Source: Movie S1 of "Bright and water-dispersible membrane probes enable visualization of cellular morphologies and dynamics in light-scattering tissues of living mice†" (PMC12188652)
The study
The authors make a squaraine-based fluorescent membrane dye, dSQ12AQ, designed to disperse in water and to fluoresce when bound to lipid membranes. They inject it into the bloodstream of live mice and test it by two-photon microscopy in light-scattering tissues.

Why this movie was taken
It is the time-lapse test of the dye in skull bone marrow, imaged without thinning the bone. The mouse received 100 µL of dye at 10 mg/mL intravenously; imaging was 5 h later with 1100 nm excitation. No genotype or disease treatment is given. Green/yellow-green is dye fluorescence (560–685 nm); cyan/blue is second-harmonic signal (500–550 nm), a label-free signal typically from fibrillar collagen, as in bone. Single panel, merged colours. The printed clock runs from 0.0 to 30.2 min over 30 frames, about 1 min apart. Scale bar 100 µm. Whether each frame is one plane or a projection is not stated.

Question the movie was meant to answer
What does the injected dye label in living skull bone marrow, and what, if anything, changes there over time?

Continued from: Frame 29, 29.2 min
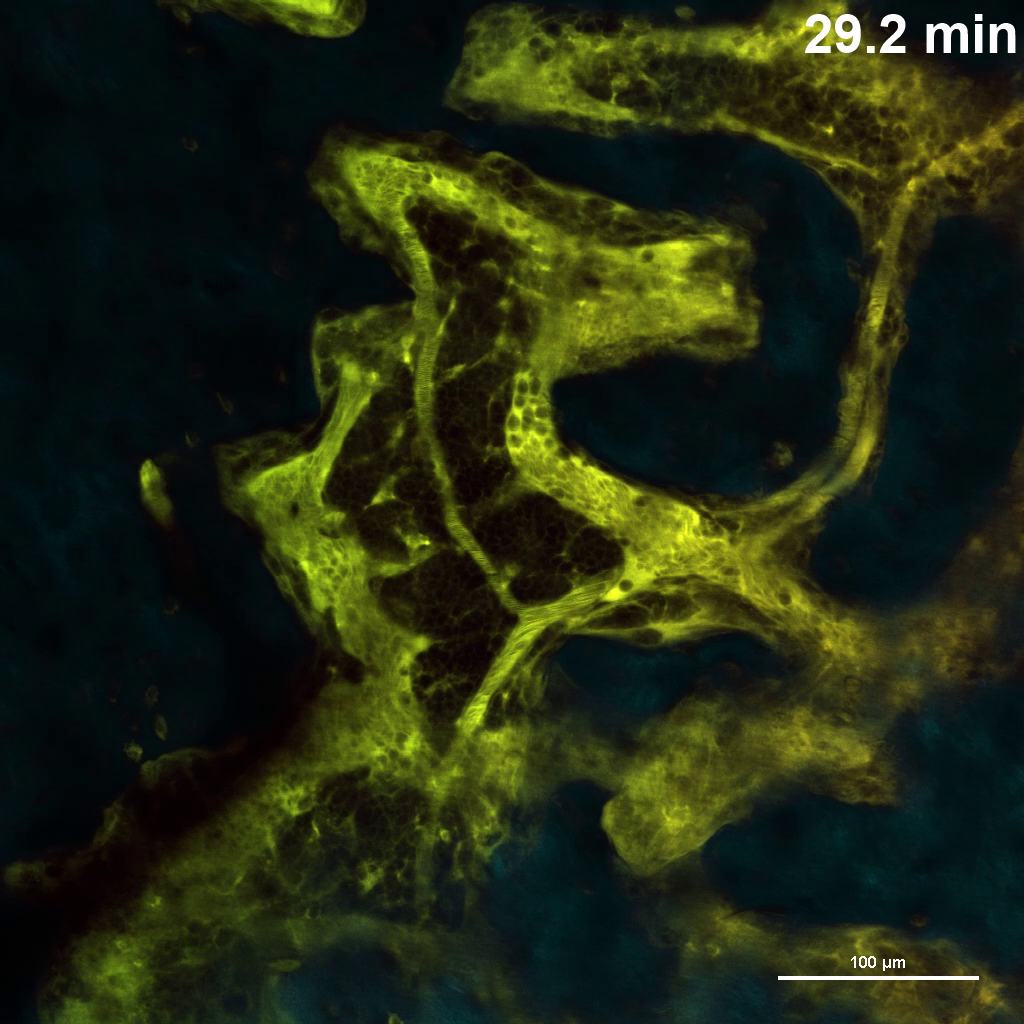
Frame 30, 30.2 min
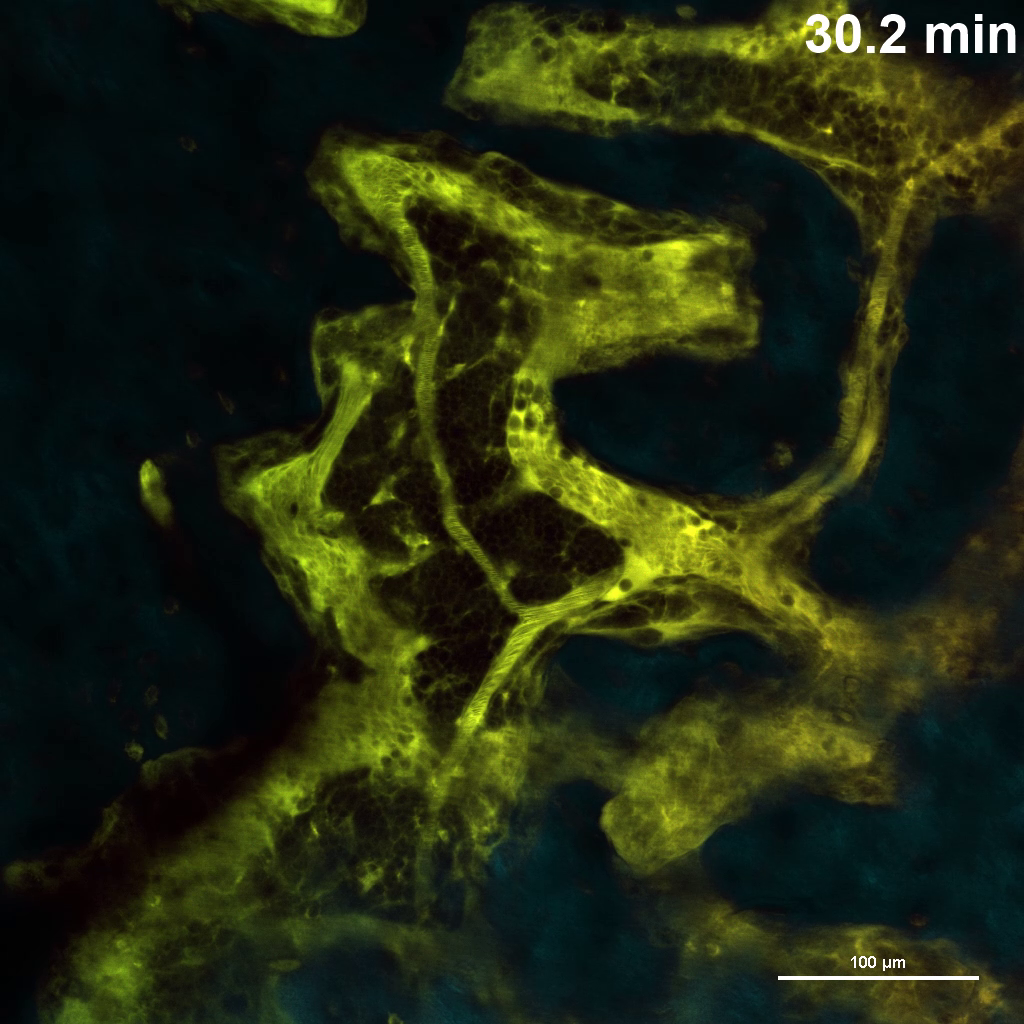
The white blood cells in the sinusoid's neck are partly regrouping. The pair at the far end and the file along the marrow-side wall stay close to their places of a minute ago, while the bone-side file is broken up and bright dyed plasma or membrane fills part of its space. That fits a wall-bound group, probably held by adhesion, beside looser neighbours that slip past or shift.

Beyond the neck, blood still shows a coarse cell mesh. The slowly moving leukocyte on the bone-side flank is still there, barely displaced over the last minute, and a few other round, dye-excluding cells stand out farther along that wall. The cell at the marrow island's edge and the one by the vessel junction remain, the latter in the same place since 8.3 min. The narrow vessel is still striped by flow.

Over the half hour, vessels remain the brightest structures, but the packed marrow cells fade to about a third to a half of their first signal while the blood loses only about 15–20%. Moving blood brings fresh dye; the stationary cells probably bleach faster than new dye reaches them. The other main change is leukocyte gathering on sinusoid walls, mostly in the neck and also elsewhere. No cell is seen crossing the wall, and what triggers the gathering remains unknown.

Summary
Skull marrow packs blood-forming cells between narrow vessels and wide sinusoids, through which blood exchanges solutes and mature cells with the tissue. Five hours after injection, dSQ12AQ is bright in the vessels and fainter around marrow cells. Striping in the narrow vessel throughout, and a mottled sinusoid texture that changes each minute, show that blood keeps flowing.

Two things change. First, round, dye-excluding cells, probably leukocytes, gather on sinusoid walls. In one neck a few are held from about 3 min, and about ten crowd it by 11.5–12.5 min and stay, rearranging, until 30.2 min. Some persist: one at the neck's far end from about 3 to 11.5 min, one on the marrow-side wall from 15.6 min to the end, and a pair from about 23 min. Smaller groups form in another sinusoid and along nearby walls. Second, dye signal fades in the packed marrow cells to about a third to a half of its start, while most blood loses only about 15–20%. Packed marrow cells stay put; one stellate cell, probably a macrophage, gradually loses its compact shape from about 20.9 min.

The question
The movie answers the question largely for labelling. From 0.0 min onward, dye marks the vessel network, outlines packed marrow cells, and brightly labels scattered stellate cells; small profiles in bone are probably osteocytes. Dye therefore leaves the blood, but cell identities are inferred from shape and position, and bright vessels could hold dye in blood-cell membranes, endothelium or plasma components. The pattern persists but its balance shifts, because marrow and bone-cell signals fade faster than blood. Change over time is also clear in the neck: compare 0.0 and 4.2 min with 12.5, 16.7, 25.0 and 30.2 min. Cells that keep one place for many minutes favour adhesion for part of the group; the rest may only be queueing. No wall crossing is seen.

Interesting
First, leukocytes gather most in the neck, yet blood at another depth of the same neck stays mostly streaked over the same minutes, so the cluster probably lines one part of the vessel without plugging it. This could be a local adhesive patch, a low-flow pocket, or a response to imaging. I am confident of the clustering, but not of its cause. Leukocyte and endothelial markers, integrin or selectin blockade, faster imaging, and lower laser dose would help separate these.

Second, two cells appear to crawl. One beside the vessel junction is round until 3.1 min, stretches by 4.2–5.2 min, and is round again about 7–8 µm away by 8.3 min, where it stays. Another moves about 2–3 µm per minute along the bone-side flank of the wide sinusoid at 26.1–29.2 min. Confidence is moderate, because the first is indistinct at 6.3–7.3 min and replacement between frames is possible. A z-stack with an endothelial label and a leukocyte reporter at a few seconds per frame would settle this.

Third, the uneven fading works like an unplanned bleaching test: flowing blood is renewed, but fixed marrow cells probably take up new dye slowly. The same fading at a second depth, with little loss of second-harmonic signal from bone, argues against focal drift alone, though loss of dye from the cells is possible. Small profiles in bone, probably osteocytes, fade too. Imaging the same site with different pauses and laser doses, and then watching for recovery in the dark, would separate bleaching from dye loss.

